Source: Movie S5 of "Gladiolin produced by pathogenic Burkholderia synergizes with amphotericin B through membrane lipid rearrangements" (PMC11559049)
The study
The authors study how gladiolin, a polyketide made by the bacterium Burkholderia gladioli, and polyene antifungal drugs act on fungi and on model membranes, alone and in combination.

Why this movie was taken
It is part of a set of atomic force microscopy (AFM) time courses comparing treatments on the same kind of membrane. No cells are filmed. The sample is a supported lipid bilayer of POPC:ergosterol (80:20) on mica, in buffer, with 20 µg/mL natamycin, a short polyene that binds ergosterol. There is no fluorescent marker: colour shows surface height, darker being lower and brighter yellow higher. In the paper's matching AFM figure, black spots are areas where no bilayer formed. Single panel, top view, field about 5 × 5 µm, scale bar 1 µm. The methods say treatments were tracked for 120 min; no clock is printed, so the exact time of each frame is unknown.

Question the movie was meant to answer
Does the surface of the bilayer change over time with natamycin alone, and if so, how, where and when?

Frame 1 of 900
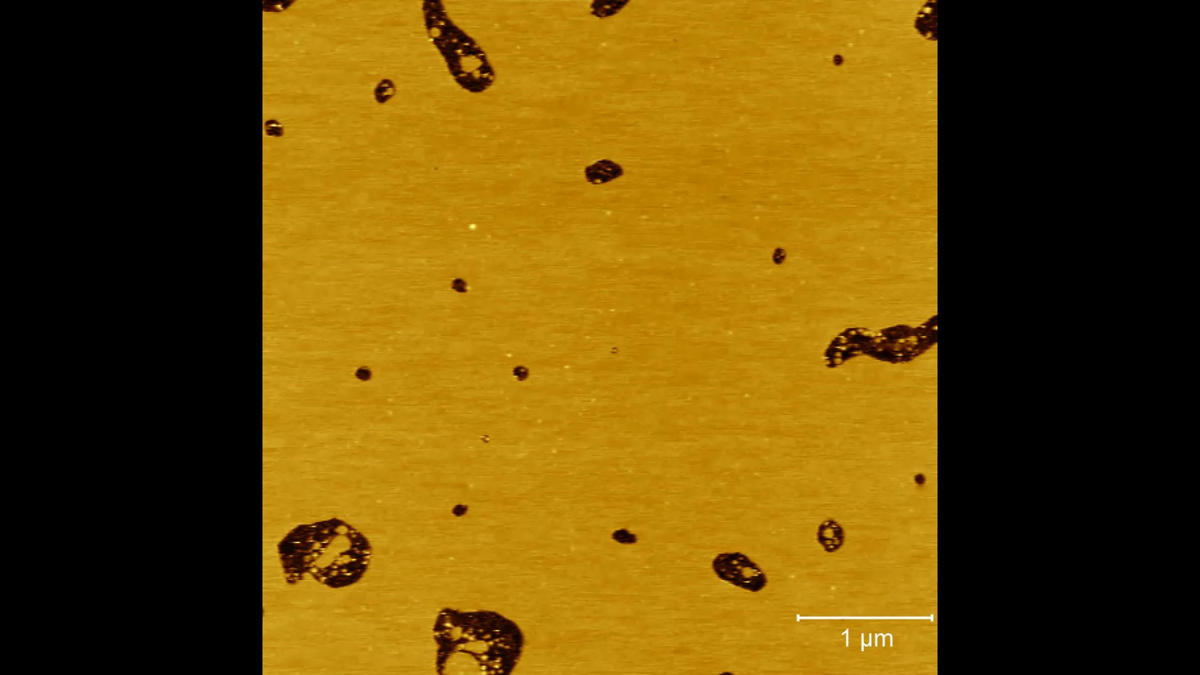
The system is a minimal stand-in for a fungal plasma membrane: POPC supplies a fluid bilayer, and ergosterol, one lipid in five, packs between its acyl chains, ordering and thickening it while leaving the lipids mobile. Mica supports the sheet across a thin water film, so the upper face is the one a drug in the buffer would meet directly. This scan comes before the movie's natamycin label, so it most probably shows the membrane before the drug. Other work shows that natamycin binds ergosterol but, unlike amphotericin B, does not permeabilise membranes; it undermines ergosterol-dependent membrane transport (PMC4911417). The experiment asks whether binding alone reorganises the lipids enough to change the surface, by thinning, raised drug–sterol patches, pits or loss of bilayer.

The bilayer is continuous and nearly level, with no distinct thicker and thinner domains, which fits POPC and ergosterol mixing evenly at this resolution. It is interrupted by sharp-edged gaps, from under 0.1 µm to over 0.5 µm across, where lipid probably never spread and fused. Islands inside the larger gaps reach about the height of the surrounding sheet, so they are probably bilayer patches; the smaller specks may be lipid fragments or adsorbed vesicles. Scattered raised dots on the sheet are probably vesicles or debris. Gaps, islands, specks and dots are all part of the baseline, present before natamycin is announced.

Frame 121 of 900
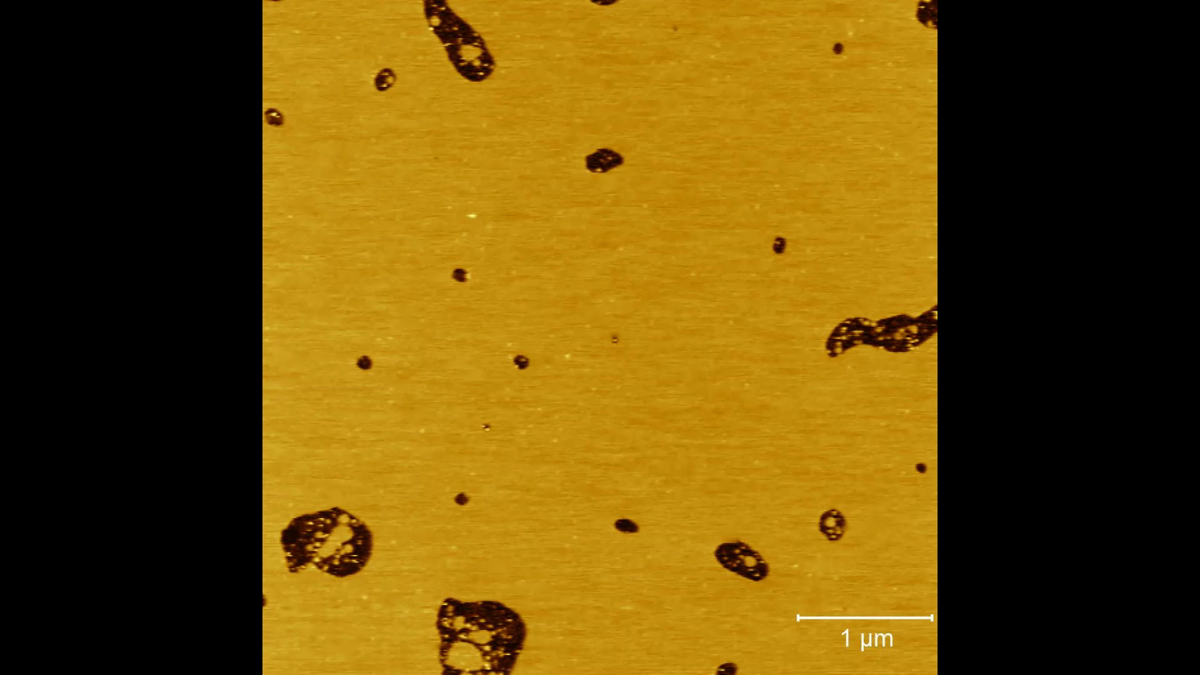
Natamycin is announced within this interval, by a label between the second scan and this one, and the bilayer does not visibly respond in the first scan after it. The gaps move together as the scanned area drifts, but their sizes, irregular outlines and spacing match the two scans before the label: their rims shift by no more than about 3 nm, which sets the scale of scan-to-scan variation. The larger islands persist. Lipid is therefore neither visibly retreating from the edges nor spreading to close the gaps. An exposed bilayer edge costs energy, which would favour rounding or closure, so the elongated gaps are probably held in place by contact with the mica.

The intact sheet shows no new thicker or thinner patches and no spreading pits. A faint low point near its upper margin is too small to count as an event. The tallest dot on the sheet keeps its place, so it is probably attached, and since it was there before the label it is not a product of the drug. Some tiny specks within the gaps change appearance, no more than scan-to-scan variation.

Natamycin may already be binding ergosterol, but any binding has not visibly reorganised the lipids at this scale. A small, uniform height change could still escape this view.

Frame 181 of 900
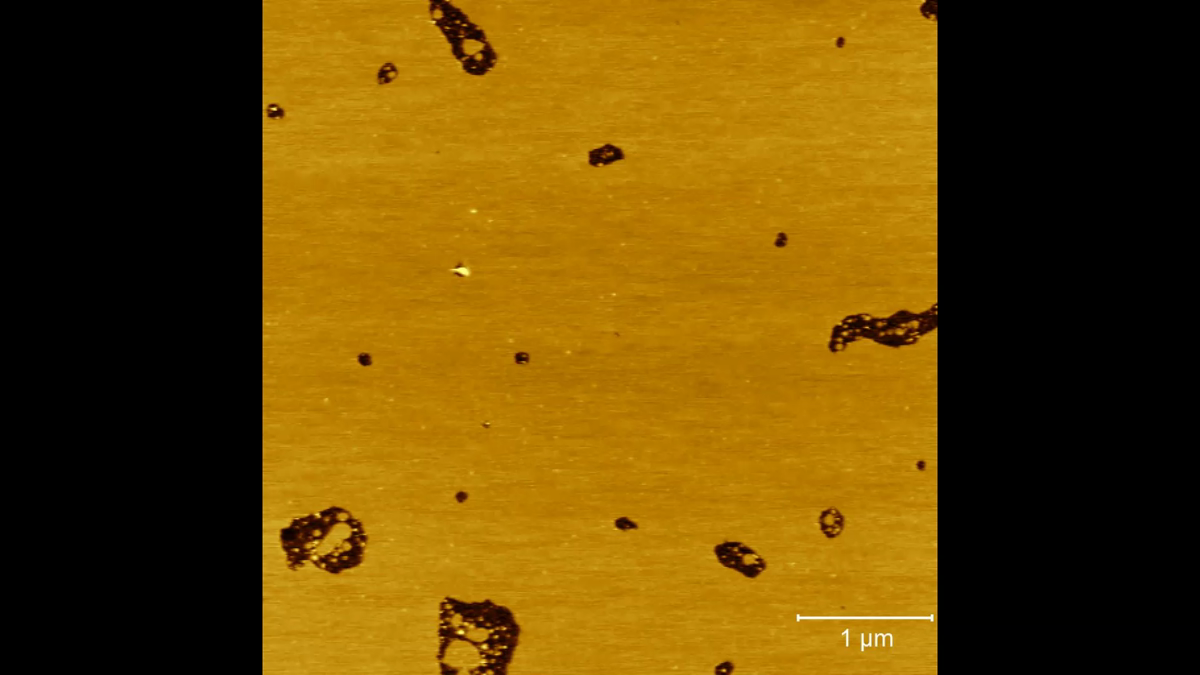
The bilayer stays unchanged through most of this interval, and then every gap looks narrower at once in the latest scan. Isolated gaps lose roughly 10–25% of their area, which means each rim sits about 4–10 nm further in, far beyond the variation of the earlier scans. The outlines turn scalloped, and the tiny gap near the centre of the sheet is reduced to a faint trace. Lipid could be creeping in, by merging with fragments at the rim or because bound natamycin slightly expands the sheet. However, separate gaps of different sizes narrow together between two scans, while specks inside them look larger, so a blunter tip probably explains much of it. Some local lipid movement at the rims remains possible.

A tall particle appears in the same scan at one small gap and covers most of it, spanning about 0.14 µm along the scan line. It could be a drug aggregate, a vesicle or a lipid fragment trapped at the exposed edge. A small bright speck was already flickering at this rim before the natamycin label, so the particle may have grown from existing material, or the tip may have dropped it there.

The continuous sheet stays intact; its shading along the scan lines is probably levelling, not thinning.

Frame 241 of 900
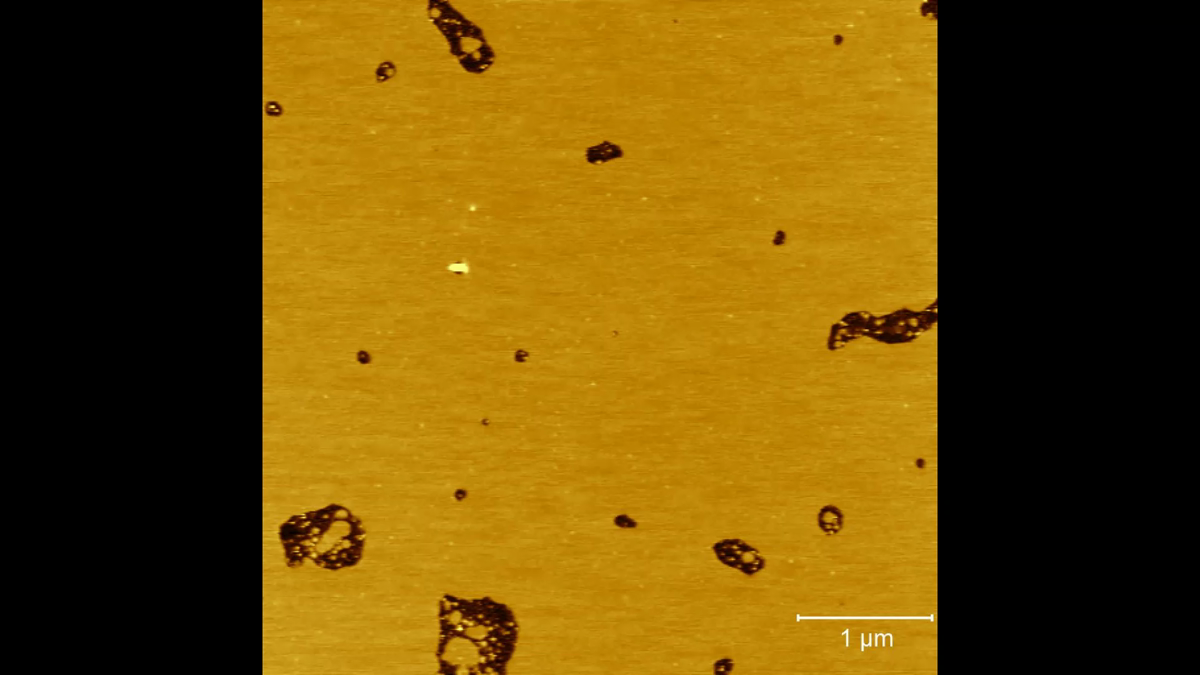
The bilayer has largely settled: the slight gap filling of the last interval does not visibly continue. The larger gaps keep their widths and scalloped rims, and the tiny defect at the centre of the sheet persists as a faint trace, neither sealed nor reopened. Natamycin is therefore not driving steady spreading here. The earlier narrowing was probably a brief relaxation of the edges or partly a tip effect.

The clearest possible change is inside the gaps. In the small ring-shaped gap and its larger neighbour, the islands look smoother and rounder, which would fit fluid lipid shortening its costly exposed edge and perhaps absorbing nearby specks. The difference is close to scan-to-scan variation, so this is tentative.

The tall particle stays at its small gap and looks broader, perhaps by gathering lipid or drug, or by being dragged by the tip. The continuous sheet gains no pits or raised domains, and its earlier shading has evened out, supporting the levelling explanation over thinning. Any ergosterol binding still leaves the sheet intact.

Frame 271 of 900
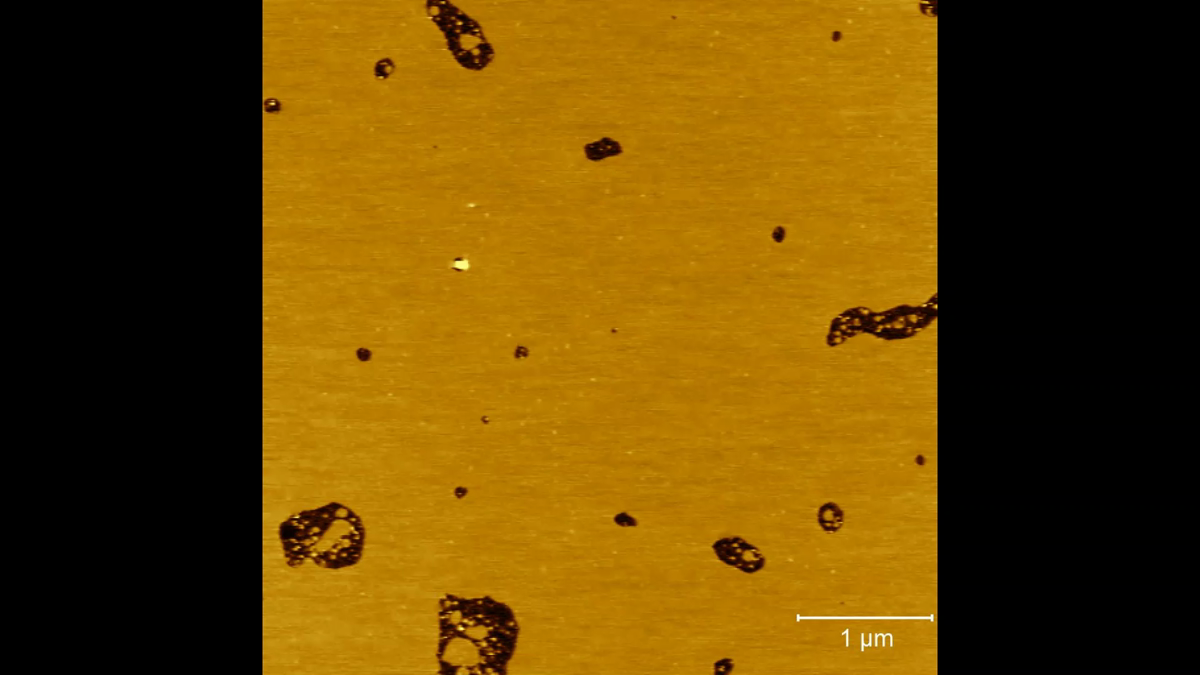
The gaps in the bilayer begin to widen again, slightly and together, reversing the direction of the earlier narrowing. Most gaps gain about 2–15% of their area over this interval, a few nanometres or less at each rim, while the islands inside them keep their places. Lipid may be drawing back from rims it had covered, but a tip regaining its sharpness would widen all gaps in the same direction, and would also make the rounded patches in the long gap look more distinct, as they do here. The tip explanation is therefore the simpler one, and it weakens the earlier idea that isolated patches are tidying their edges. Nothing ties the change to natamycin.

The tall particle looks more compact again, with more of the small gap visible around it, so its earlier broadening was more likely tip drag than gathering of lipid or drug.

The continuous sheet shows no spreading pits or raised domains, and the tiny central defect persists. Any natamycin–ergosterol binding has still not visibly disrupted the membrane.

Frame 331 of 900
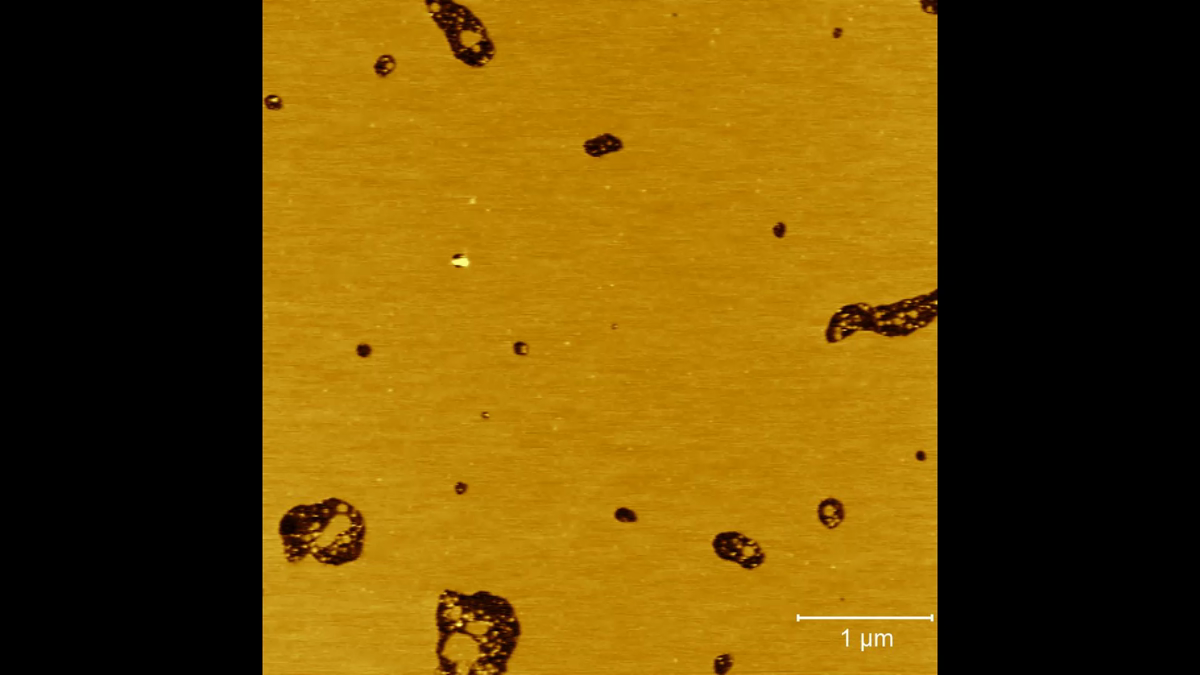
The gaps continue to widen while their rims become smoother. The larger gaps gain another 4–12% in area, most clearly the long gap at the field's edge, whose blunt end loses some of its scalloping. The angular gap in the upper sheet widens a little and keeps much of its angular outline. Fluid lipid flowing along an exposed edge to shorten it would smooth the rim, but it would not enlarge separate gaps in step. A tip becoming sharper would do both, so the common widening is probably mainly an imaging effect, with local lipid flow possible on top. In the paper's drug-free movie of the same lipid mixture, rims move more than this, so relaxation without natamycin is also a sufficient cause.

Inside the long gap, the rounded patches that stood out last time are less clear near its bend, so that change was probably scan-to-scan variation rather than steady merging. The tiny central defect fades again, close to the resolution limit.

The continuous sheet shows no new pits or raised domains, and the tall particle stays at its gap. Ergosterol binding, if under way, is still not breaking up the membrane.

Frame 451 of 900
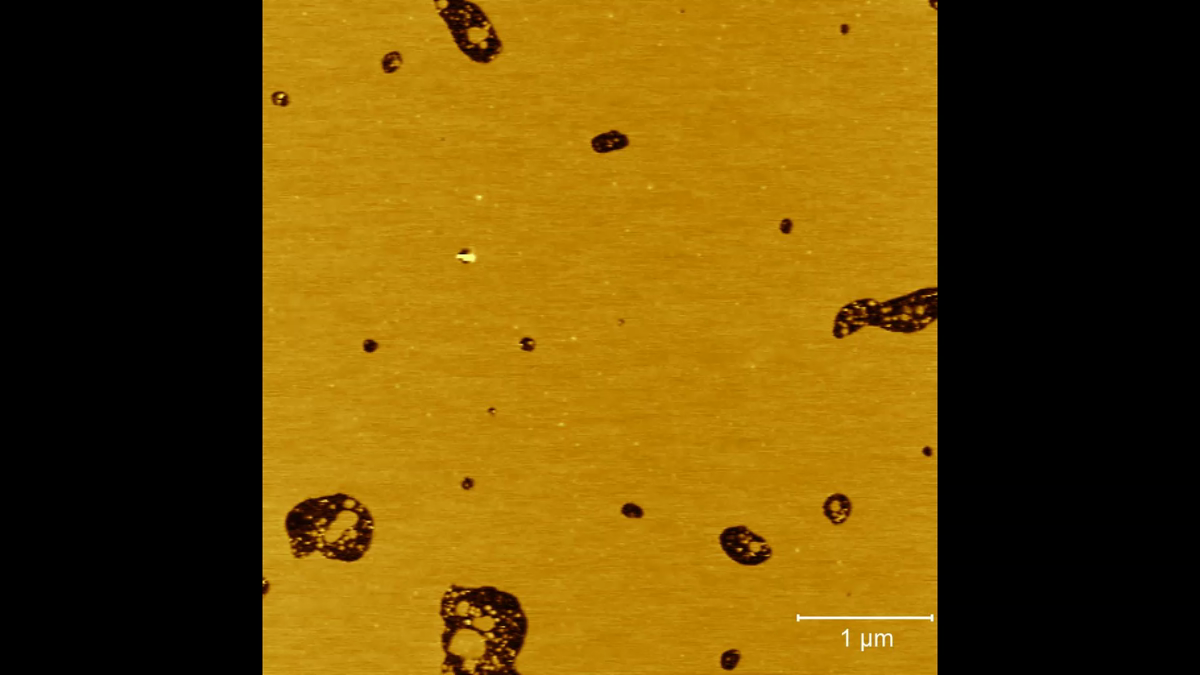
The gaps widen until midway through this interval, by which time most are about as large as before the earlier narrowing, and then they slip back slightly. Their rims end up rounder: scallops of bilayer along the large lower-left gap disappear, leaving a smoother curve, the oval gap near it loses its corners, and the far margin of the long gap straightens. The recovery shows that the earlier narrowing was not lasting filling by lipid. A tip regaining its sharpness explains the common change in size. It does not fully explain the local reshaping, because the long and oval gaps no longer have the outlines they had at first, so fluid lipid has probably also flowed along exposed edges to shorten them.

The main islands in the two largest gaps stand clear of the rim and persist; no merger with neighbouring fragments is clearly visible. The tall particle stays at its gap, and the tiny central defects remain detectable, so they have not lastingly sealed. The small dark spot at the field's margin was brought in by drift.

The continuous sheet still shows no spreading pits or raised domains. Edge rounding occurs in the drug-free movie too, so it is not evidence that natamycin damages the bilayer.

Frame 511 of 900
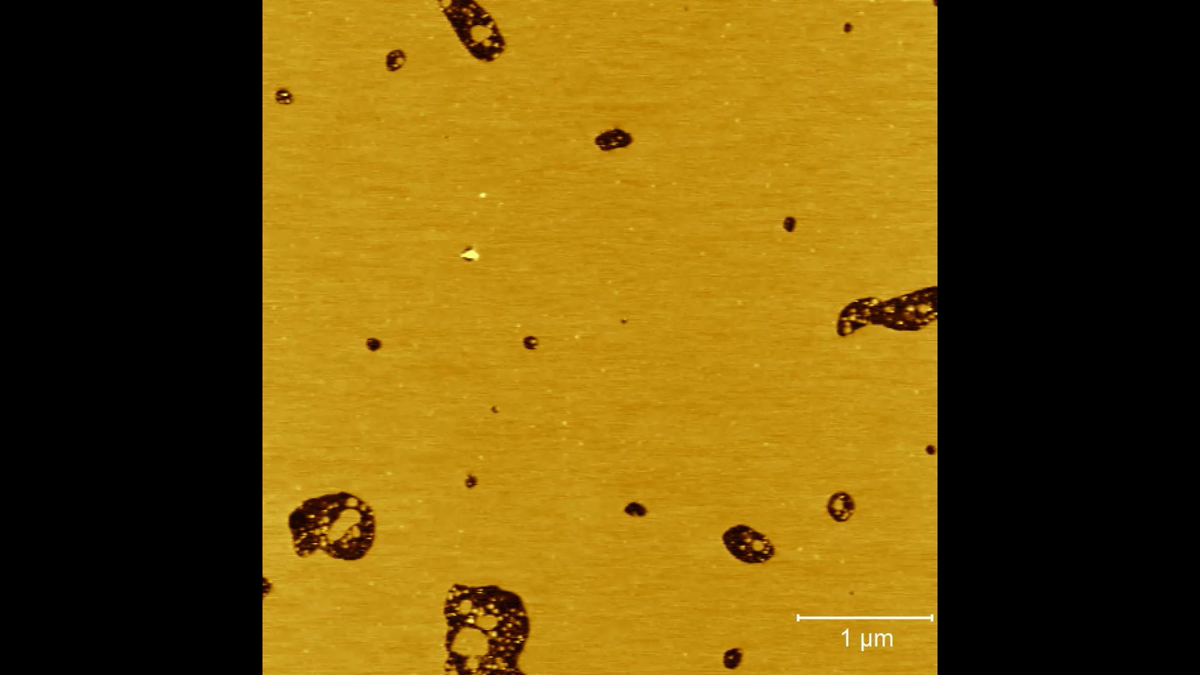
The bilayer changes little over this interval, but the drift towards rounder, wider gaps has stopped and the rims now edge slightly inward. Most gaps lose roughly 2–8% of their area, only one to three nanometres at each rim, so this is barely beyond scan-to-scan variation. The main islands and remaining notches persist. The small gap in the upper sheet even looks slightly more angular again. Lipid at the edges may be near a balance, with the cost of exposed edge offset by adhesion to the mica, with only slow inward creep or slow blunting of the tip on top.

The tall particle now hides more of its small gap, but its outline has varied between scans before, so this is not evidence of sealing. The tiny defects in the sheet remain detectable.

The continuous sheet is evenly brighter, more likely from levelling or height scaling than from thickening. With no new pits or raised domains, natamycin, if bound to ergosterol, is still not visibly restructuring the membrane.

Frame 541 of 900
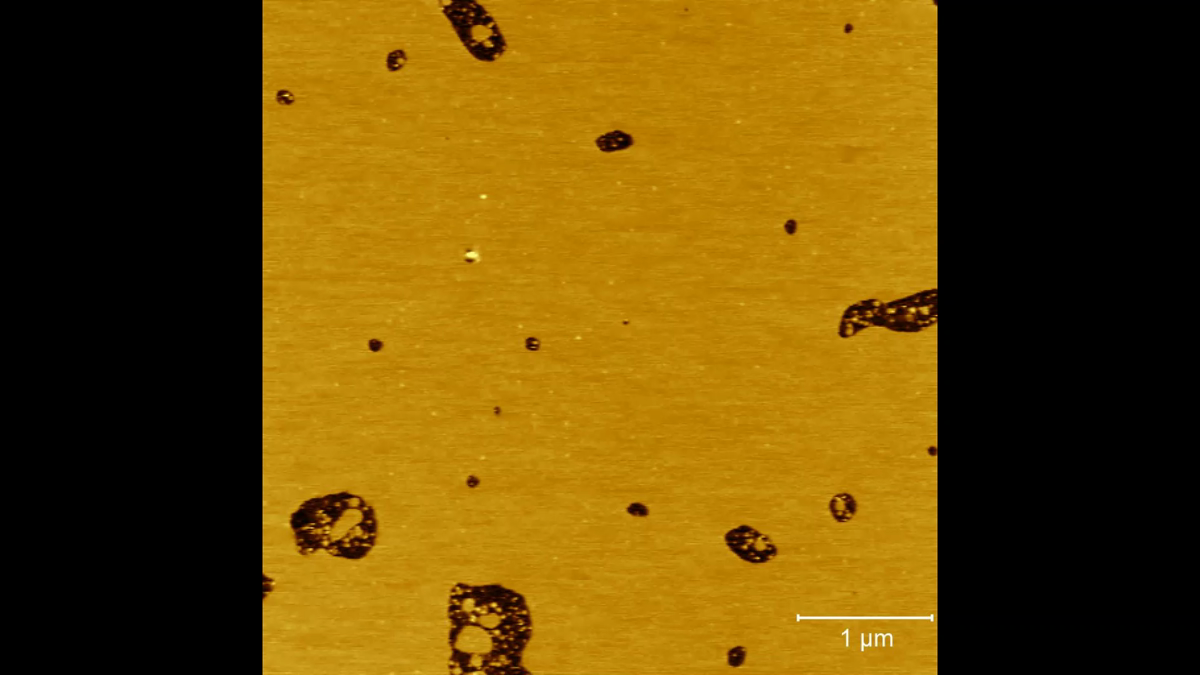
The bilayer again largely holds its structure: no gap closes, and lipid does not retreat from the edges. The rims stay put or edge inward by at most about 5 nm, most at the oval gap, while notches and main islands keep their places and the tiny defects in the sheet persist. This fits edges near a balance between line tension and adhesion to the mica, with at most slow creep.

The tall particle is compact again and its small gap is visible beside it, so the gap was masked last time, not sealed.

The intact sheet has no lower patch that stands out from scan-line noise. In the paper's amphotericin B movie on the same lipid mixture, many lower patches appear in the intact sheet and widen, so patches of that kind would be recognisable here. The evenly darker sheet is more likely levelling than thinning. Natamycin alone is still not visibly breaking up the membrane.

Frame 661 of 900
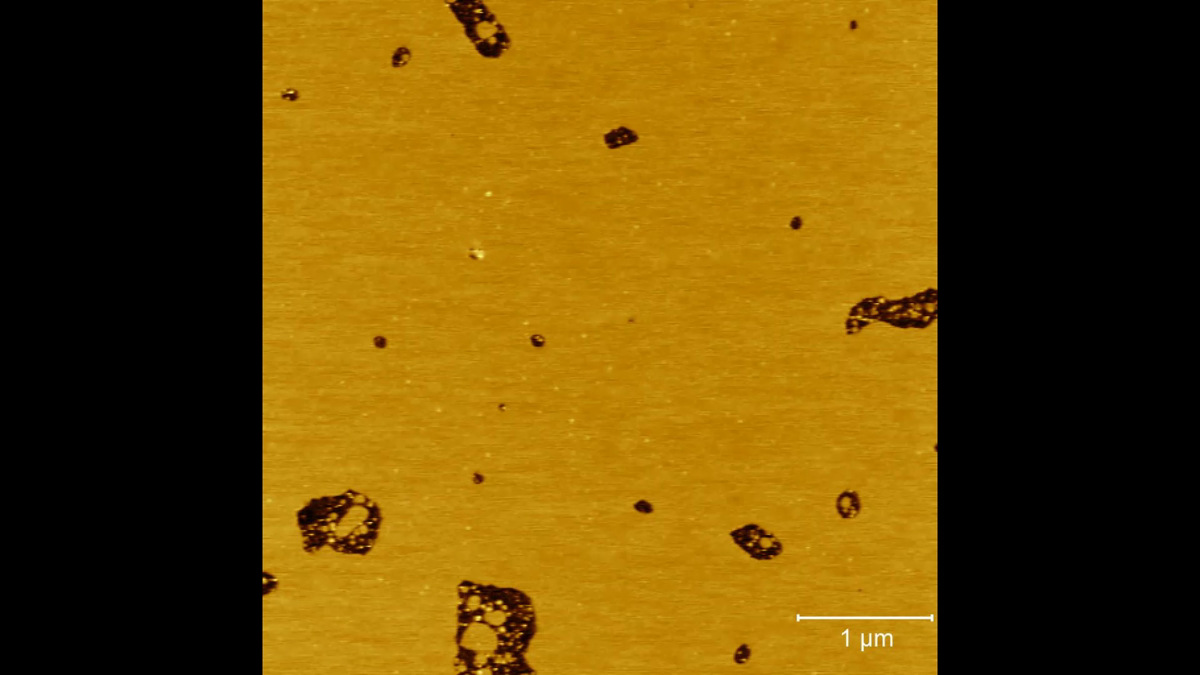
The gaps in the bilayer narrow together again, mostly in one step during the second half of the interval. Most lose roughly 10–20% of their area between two consecutive scans, 2–7 nm at each rim, and then stay narrow. The oval gap tapers at one end, the rims become scalloped and angular as they did in the first narrowing, and the bend of the long gap thins. The main islands keep their places. Mobile lipid could be advancing where it meets fragments at the rim, but the sudden, simultaneous change in unconnected gaps, and its reversal the first time, make a changed tip the more likely main cause. The smear beside one big gap in the first narrowed scan fits this.

The tall particle nearly disappears in the latest scan, leaving a faint spot that is less than half its usual extent. The tip may have knocked part of it away or imaged it poorly. Its small gap stays hard to see, so sealing beneath the particle cannot be judged.

The tiny central defect again fades to a trace, as it has before. The sheet gains no pits or raised domains: natamycin alone is still not visibly removing or breaking up bilayer.

